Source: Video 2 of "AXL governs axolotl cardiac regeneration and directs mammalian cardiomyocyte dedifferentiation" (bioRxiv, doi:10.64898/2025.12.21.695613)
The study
The authors injure the axolotl ventricle by cold, map the heart's cell types and their positions over the following days and weeks, and test what the receptor AXL does in heart muscle cells of axolotl and mouse.

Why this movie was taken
It is part of the basic description of the injury model. A transgenic axolotl expressing the calcium sensor GCaMP6 (fluorescent when it binds calcium; listed in the methods as CAGGs::H2b-GCaMP6s) was anaesthetised and laid on its back with the chest open and the beating heart exposed. The tip of the ventricle had been touched with a liquid-nitrogen-chilled probe 14 days earlier. The same heart was also filmed before injury and at 28 days (Videos 1 and 3). Single panel, widefield zoom microscope, burst of images. Colour is fluorescence intensity in the Fiji "fire" table: dark blue low, through purple, red and orange to yellow and white high. Frame interval and scale are not given; no labels or clock.

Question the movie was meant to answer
How does the calcium signal change across the ventricle as it beats, does it differ between regions, and how does the ventricle's outline change between contraction and relaxation?

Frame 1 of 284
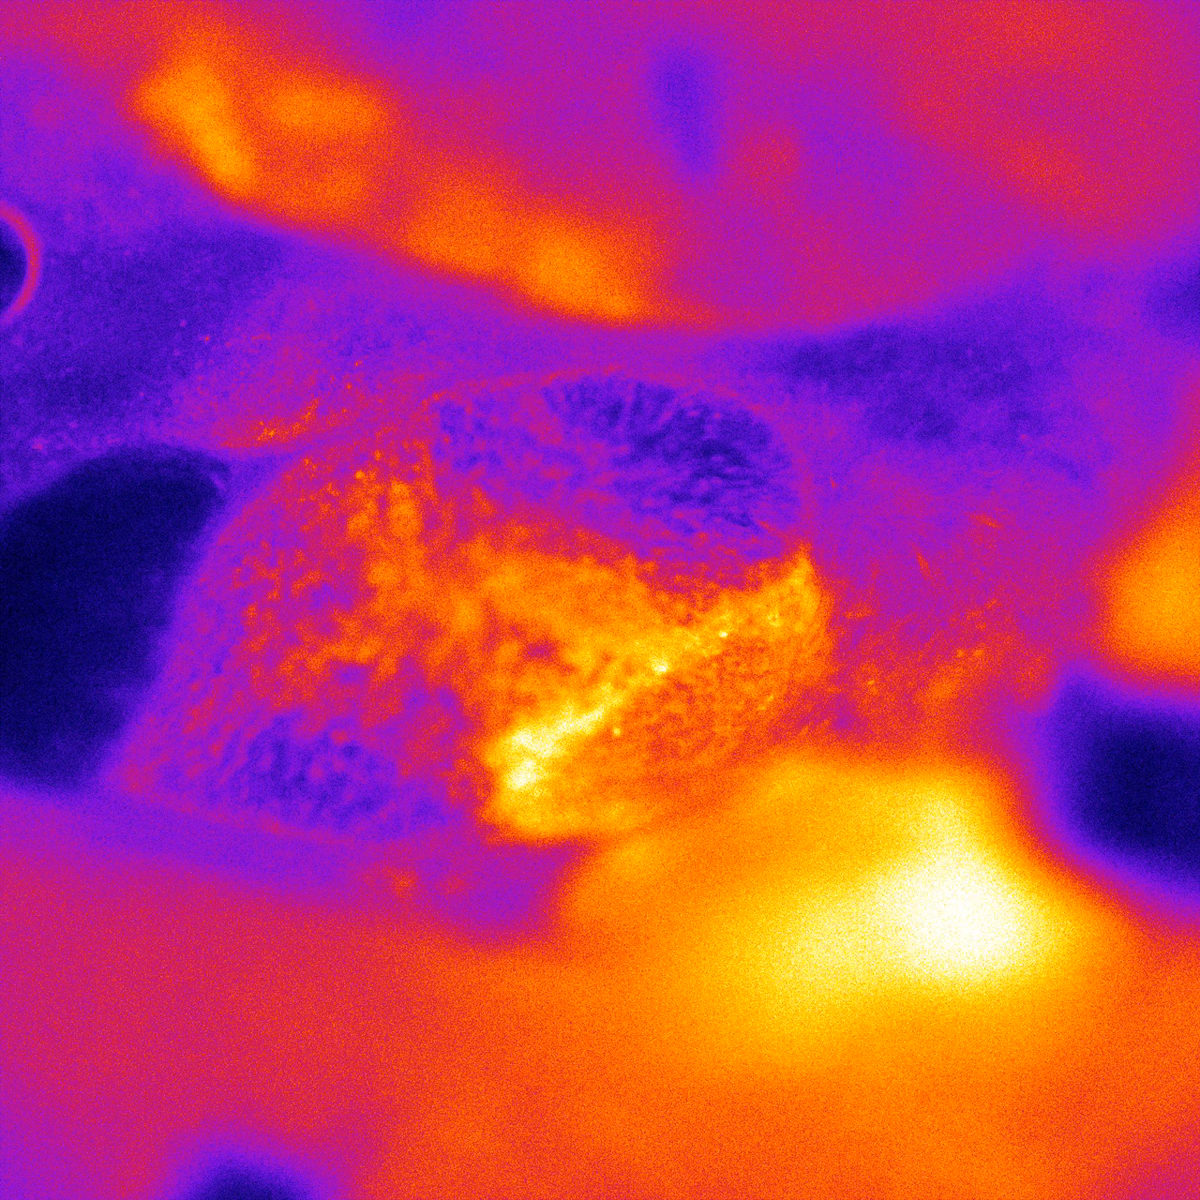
The axolotl heart is a pump with two atria, a single ventricle and an outflow tract. The ventricle is a spongy mesh of muscle strands (trabeculae) beneath a thin compact wall. In vertebrate hearts generally, each action potential passes from cell to cell through gap junctions and lets calcium into the cardiomyocytes. Calcium released from internal stores adds to it to a degree that varies between species. Calcium binding to troponin starts contraction, and its removal lets the muscle relax and the chamber refill. GCaMP6 reports this cycle; if it is histone-tethered, as listed, it reads calcium in nuclei, and the CAGGs promoter also drives it in non-muscle cells. Cryoinjury kills muscle at the tip, so the test is whether that region, 14 days on, still takes part in the calcium cycle and shortens.

The exposed heart is already uneven in signal. A broad, mottled area, probably trabecular ventricle, has low signal at its margin and higher signal inward, next to a strongly fluorescent zone crossed by a brighter ridge and a weak, coarsely textured lobe. These differences could reflect calcium, but also reporter level, tissue thickness, blood absorption or scar autofluorescence. One frame cannot separate these, fix the beat phase or place the wound.

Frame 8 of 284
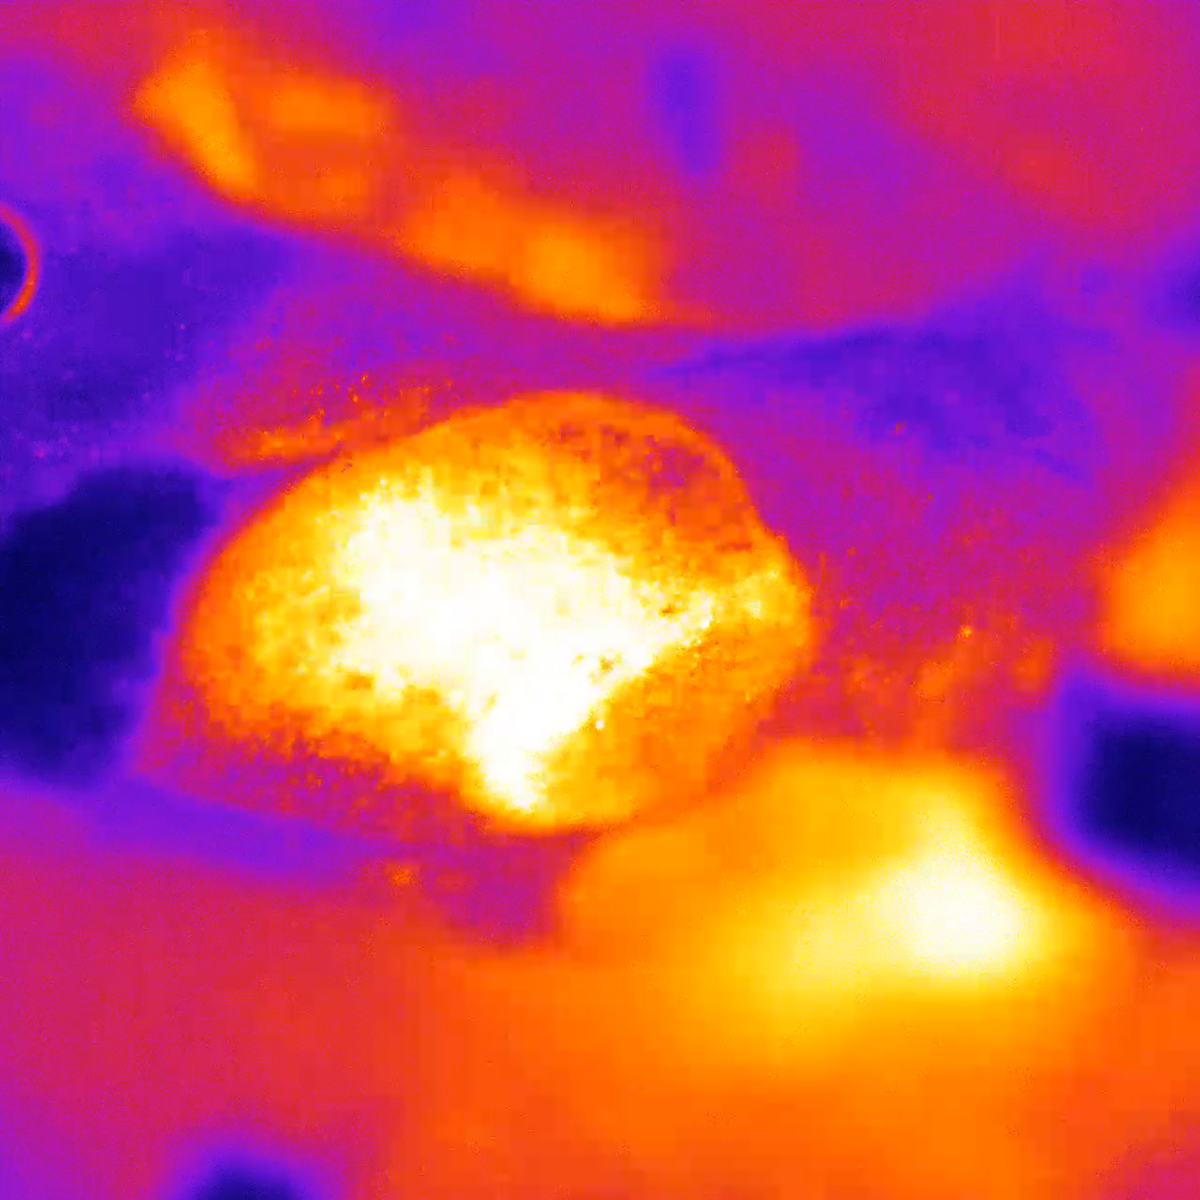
The ventricle is entering a beat: an action potential is probably sweeping its muscle and raising calcium. GCaMP6 climbs steeply over the broad mottled area while the surrounding tissue changes only slightly, so illumination is not the cause. The rise is already under way in the first frames, and the coarse lobe's margin draws in alongside it. The side wall facing the dark area hardly moves and is starting back outward by frame 8. Shortening muscle squeezing out blood may add to the brightness.

The response is uneven in size more than in timing. The central muscle rises most steeply and saturates the display, hiding its peak. The coarse lobe starts to brighten within a frame or two of the centre but reaches a lower level, so it looks late. This points to nearly synchronous excitation, with the lobe's signal probably veiled by the blood between its strands. The opposite lower margin also ends dimmer than the centre.

The patch beyond the bright ridge, already fluorescent at rest, barely changes. That sharp border makes it the best candidate for the cryoinjured tip, with its steady signal perhaps from scar autofluorescence or non-muscle cells, though its position alone does not prove this.

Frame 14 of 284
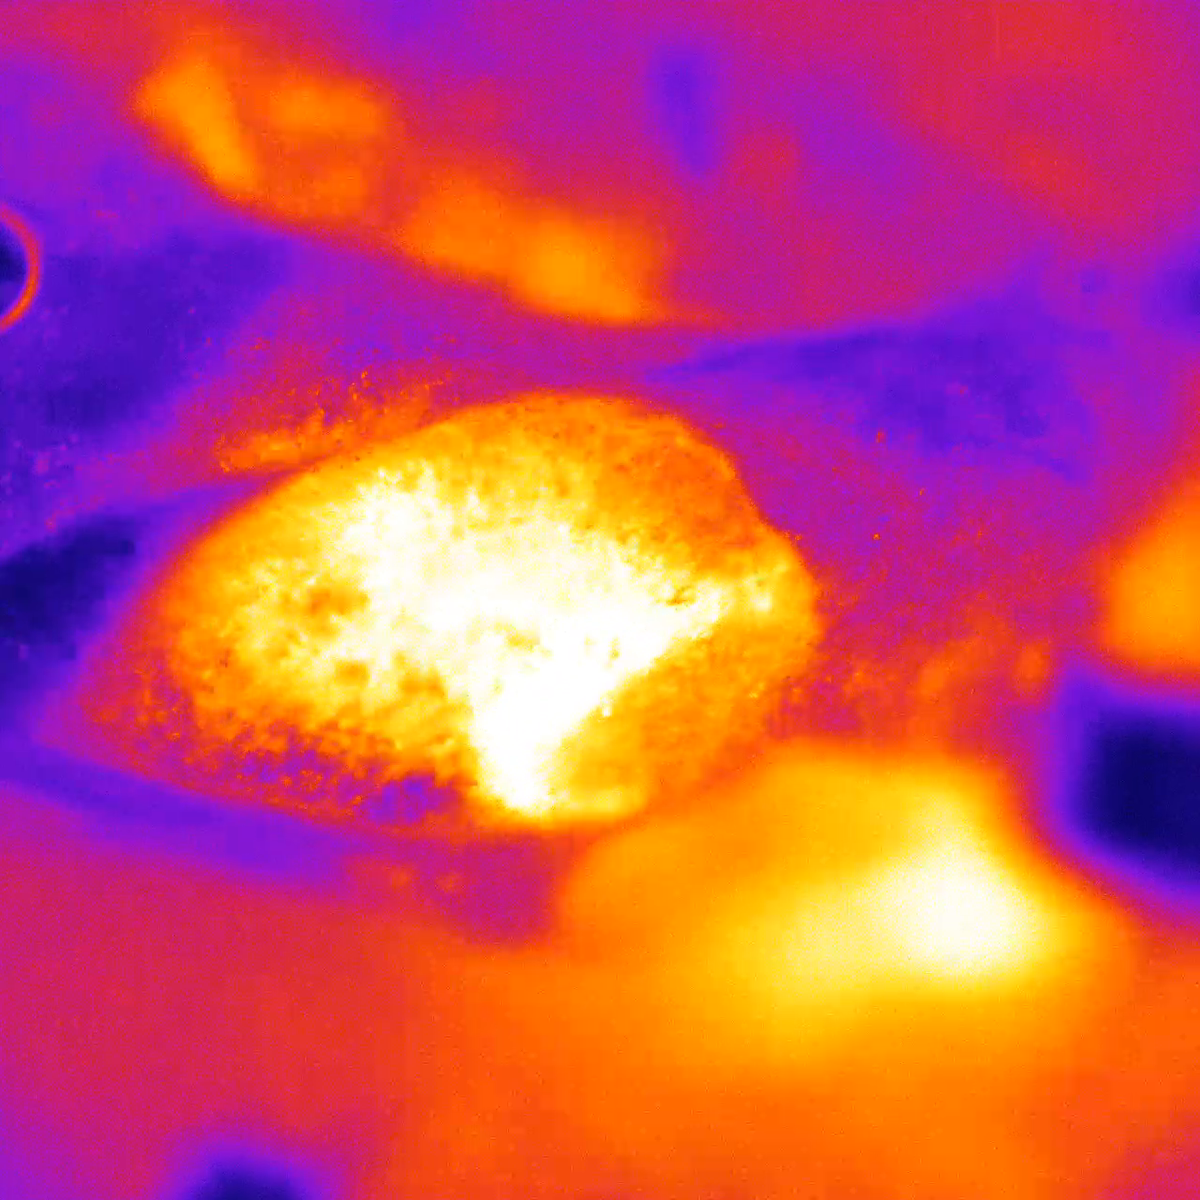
The ventricle is at its calcium peak, and its regions are moving differently. The coarse lobe is still drawing in, as expected of contracting muscle. The side wall farthest from the bright ridge instead moves outward steadily and spreads over more than half of the dark neighbouring area. That wall may be relaxing early and refilling, bulging under pressure from the lobe, or shifting as the heart swings. The shrinking dark area could be a blood-filled atrium emptying or just a gap being covered. In the same heart before injury, a dark chamber also lies at the end opposite the tip and shrinks when the ventricle lengthens toward it, which favours an atrium.

Most central muscle still saturates GCaMP6 as that wall extends, and only later does its signal break into darker flecks, with the lower margin dimming most. Calcium may be starting to be pumped back into stores and out of the cells, though blood refilling the trabecular spaces would also darken this tissue.

The coarse lobe continues to brighten slowly. Since the centre is clipped, this does not show that the lobe was activated late; blood leaving its spaces would also unveil it. The patch beyond the ridge stays nearly steady, so it remains the leading candidate for the injured tip.

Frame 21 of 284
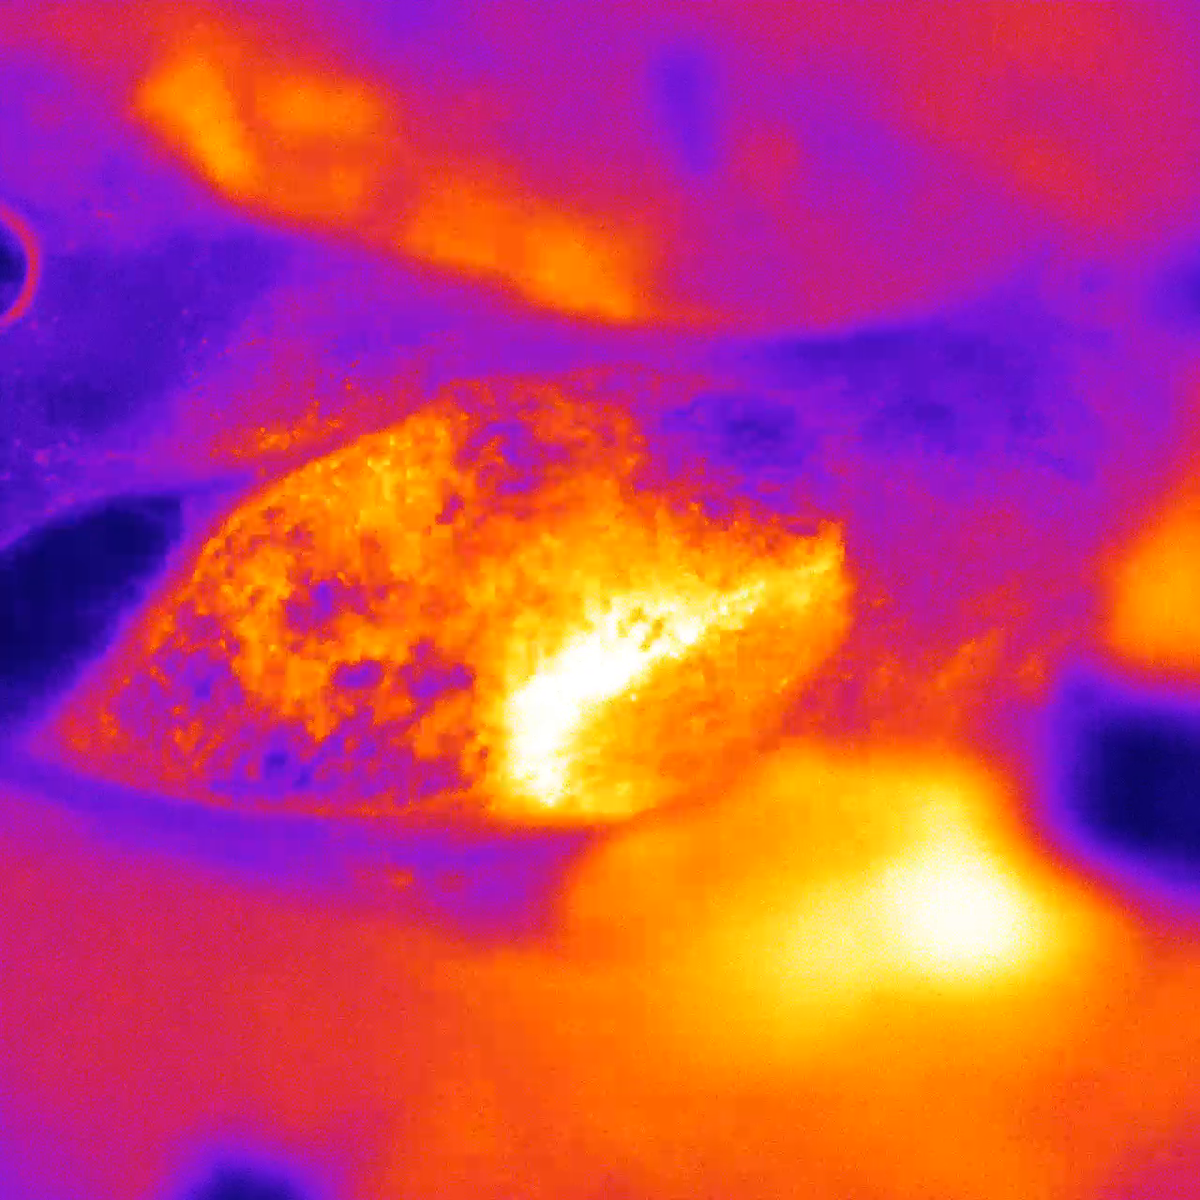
The ventricle begins to relax, and its muscle is probably clearing calcium into internal stores and out of the cells. GCaMP6 falls across the mottled wall while nearby tissue stays nearly steady. The lower margin and side wall lead and the centre follows gradually, more slowly than the upstroke. Dark flecks deepen and widen largely in place, which suggests blood refilling fixed spaces between trabeculae, adding to the calcium-related dimming.

The coarse lobe holds its signal longer than the central muscle, then loses about half of it in the last few frames. A drop this abrupt, with dark spaces reopening between the strands, suggests blood flowing back in on top of calcium clearance. The ridge narrows but stays saturated, so its own calcium decay is unreadable. The saturated area retreats across the muscle toward the ridge, so clearance appears to finish last on the side of the suspected wound. The patch beyond it moves with the ventricle but changes little in signal, so movement alone does not show that it contracts.

The side wall extends until about frame 17 and then draws back, so the dark area shrinks a little further before enlarging. An atrium refilling with blood could do this, but so could a reopened gap.

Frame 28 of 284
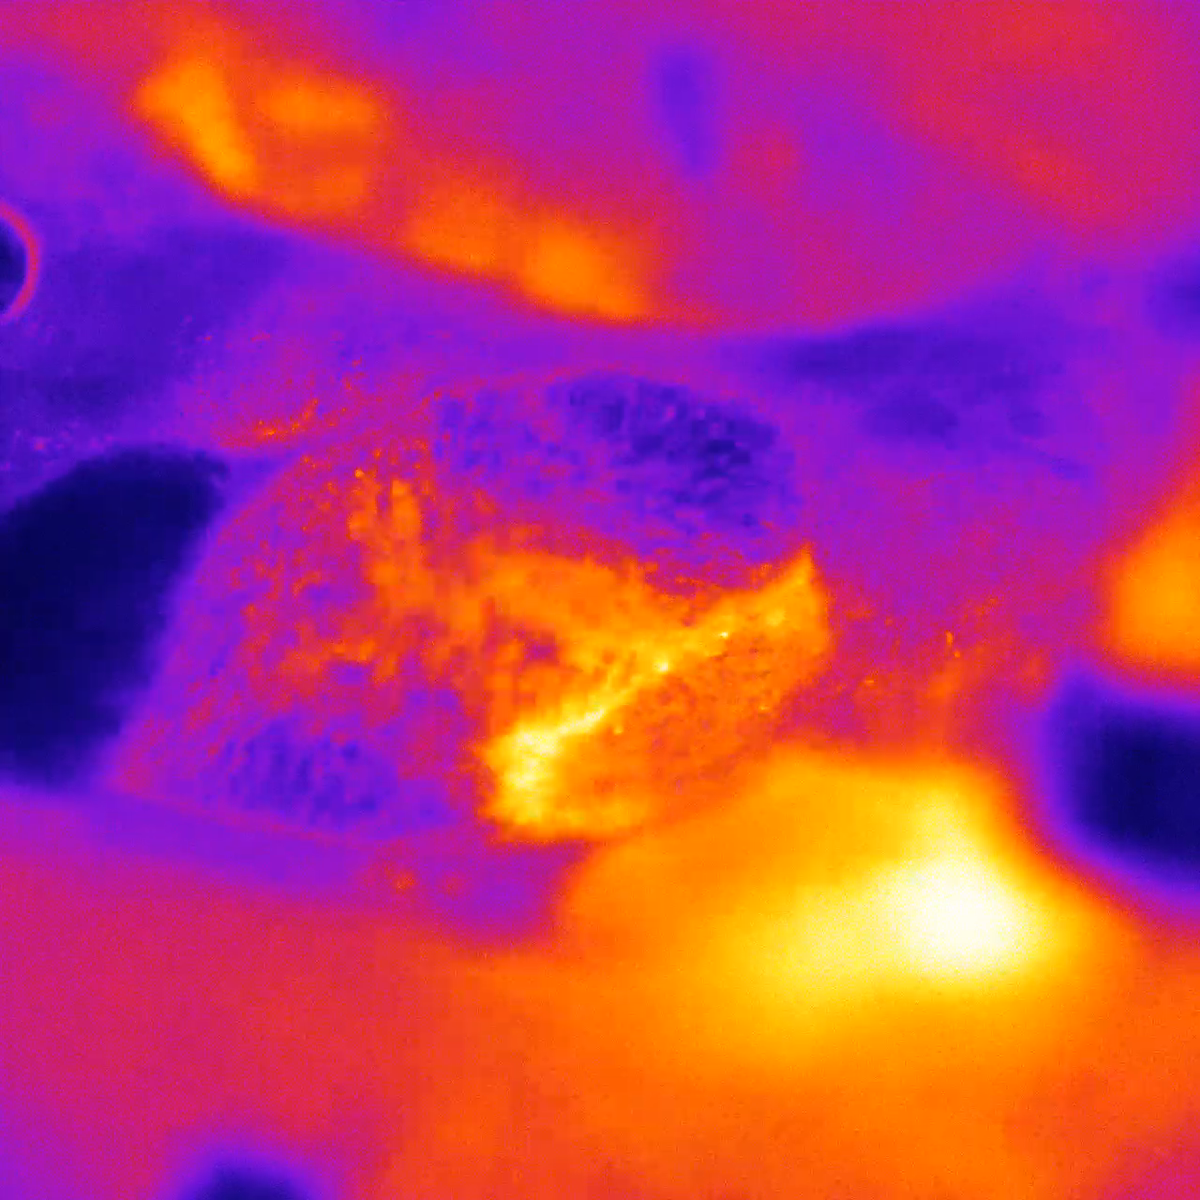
The ventricle finishes clearing calcium and, at the very end, probably starts its next beat. GCaMP6 falls quickly across the mottled wall, reaches its low at about frame 26, and then rises again. The new rise is clearest in the central muscle beside the ridge, where signal changes most; the side wall brightens only slightly, so this is weak evidence for spread from the centre.

The coarse lobe darkens from its far end inward and becomes larger and rounder, its strands now outlined by dark spaces, probably blood. It dims slightly after the central muscle, not before it, so its calcium transient need not be shorter; returning blood probably makes its loss look sudden. The side wall draws back as the lobe expands and the signal falls. Blood or pressure shifting from the side wall region to the lobe, a filling chamber rounding up, or displacement explains this better than contraction.

The ridge dims last and finally drops out of saturation, so part of its signal is beat-linked. The patch beyond it also dims modestly: it may retain some active muscle, or catch scattered light from the ridge.

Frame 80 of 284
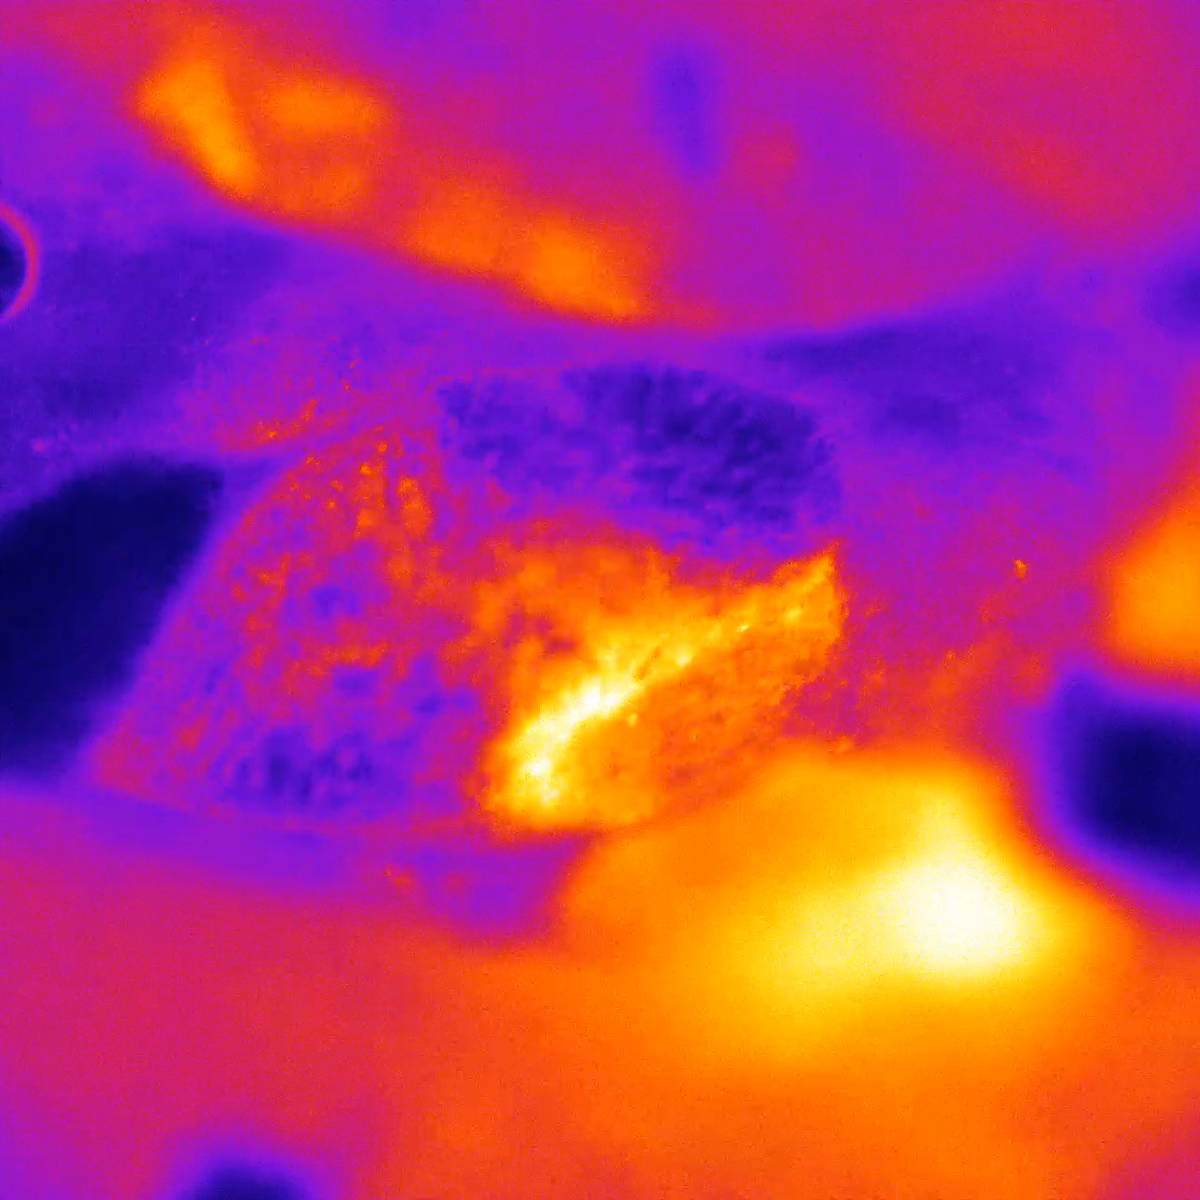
The ventricle keeps a stable, repeating beat: calcium rises and clears in the same regional pattern, and its outline returns to a similar shape each time. Activity probably still spreads quickly through coupled muscle, with no sign of fading or irregularity here. The dimmer centre now, compared with the previous view, reflects an earlier point in the cycle, before the upstroke.

GCaMP6 starts up in the centre and the coarse lobe almost together, but it saturates only centrally, and the lobe dims while the ridge is still saturated. The ridge stays bright longest. This could mean slower calcium clearance near the suspected injury, or a higher resting signal that clips the display longer. The same heart before injury also dims last toward its tip, so a late-fading tip side need not be caused by the wound. The patch beyond the ridge again changes only modestly.

The side wall moves outward while the signal is high and inward as it falls, the reverse of simple contraction and relaxation. A slow nuclear sensor could lag the mechanics, but chamber rounding, blood shifting between regions or displacement could also explain the motion.

